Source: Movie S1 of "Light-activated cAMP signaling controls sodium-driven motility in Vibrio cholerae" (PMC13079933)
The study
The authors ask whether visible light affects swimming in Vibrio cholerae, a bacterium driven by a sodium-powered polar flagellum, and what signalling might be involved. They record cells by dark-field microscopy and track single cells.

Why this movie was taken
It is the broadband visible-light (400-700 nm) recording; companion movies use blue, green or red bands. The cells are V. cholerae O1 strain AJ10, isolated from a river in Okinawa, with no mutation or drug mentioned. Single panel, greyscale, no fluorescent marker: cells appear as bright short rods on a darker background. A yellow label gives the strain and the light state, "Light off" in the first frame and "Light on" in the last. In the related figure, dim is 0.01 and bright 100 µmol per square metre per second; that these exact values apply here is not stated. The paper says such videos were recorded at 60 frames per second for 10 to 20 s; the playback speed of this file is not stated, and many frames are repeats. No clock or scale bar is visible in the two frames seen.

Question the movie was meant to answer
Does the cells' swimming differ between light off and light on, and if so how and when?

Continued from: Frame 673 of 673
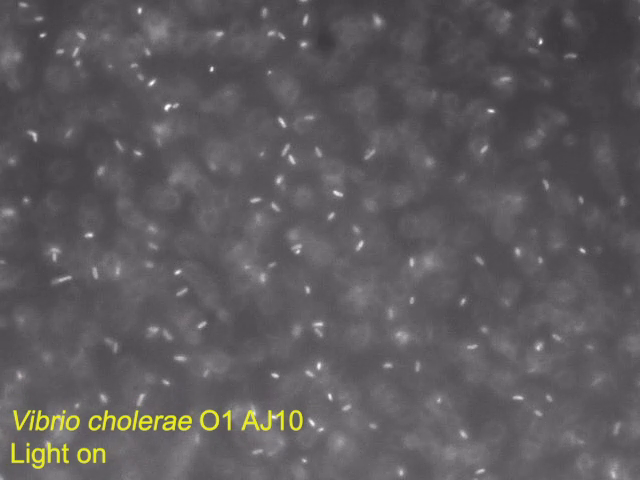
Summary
Each *V. cholerae* cell swims by turning one polar flagellum, known from other work to be powered by sodium entering through PomA/PomB. CheA and phosphorylated CheY control motor switching, and switching produces reversals and flicks. None of these molecules is visible here.

In the dark (frames 1–329), swimmers with mixed headings covered about two and a half body lengths per ten movie frames. About one sharp rod in six barely moved. Some cells reversed, among them a slow elongated one (around 175) and a rod that swam five body lengths out and back (around 275). Around frame 331 the field saturated, probably at light onset, and the caption read "Light on" by frame 353. Cells became readable again at frame 361, so the first response was hidden.

In bright light, swimmers at first covered the same distance per frame as in the dark (361–421). From about frame 425 they covered nearly four body lengths per ten frames and stayed at that level to the end. Reversals continued (for example around 407, 433, 451, 507 and 573), and some non-swimmers kept the places they had held in the dark. Contacts were brief, and no arrest, alignment or clumping appeared.

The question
The movie answers only partly. Swimming persists in both states. Travel per movie frame rises about 1.5-fold in light, which is what faster swimming would look like, and the authors' legend calls the effect photokinesis. But the rise comes some 60 frames after cells reappear, in all followed swimmers within a few frames, together with a changed frame rhythm. The smallest steps stay close to their old size; if they mark single recorded images, the cells move about a third of a body length per image both before and after. The playback rate therefore probably changed, and this file alone shows no secure speed increase. A true increase is not excluded, since recording rate and playback speed are unknown. Saturation at frames 331–359 hides the onset, so no response time can be given.

Reversals occur in dark and light, with no obvious difference in frequency, though crossings limit the count. The near-immobile fraction is about 16% in the dark and in the first readable light; a higher later value (about 20%) probably reflects fast cells being harder to follow. The pathway cannot be inferred.

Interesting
1. The step near frame 425 is shared by every followed swimmer. I am fairly confident that playback contributes, less sure that it explains everything. The original image sequence with time stamps would decide between altered playback and a delayed, synchronous rise in motor speed.

2. A long, curved cell changed between S-shaped and bent outlines (frames 397–415), and a similar one travelled three to four of its own lengths (497–553) at about two thirds of the pace of short cells. It may be an undivided cell rolling as it swims; filamentous *V. cholerae* swim more slowly in other work (PMC11708025). I am moderately sure of the rolling, less sure that it is one cell. Membrane and DNA stains with three-dimensional tracking would test this.

3. Several rods kept their places from the dark through the light, drifting slightly and pivoting. They are probably non-motile or tethered by flagellum or MSHA pili, and light neither freed nor created them visibly. Confidence is high that they persist, low for the mechanism. Compare surface and mid-fluid tracks, with and without MSHA pili, and track reversals in wild type and a *cheY* mutant under constant non-stimulating illumination, adding stimulus light separately.

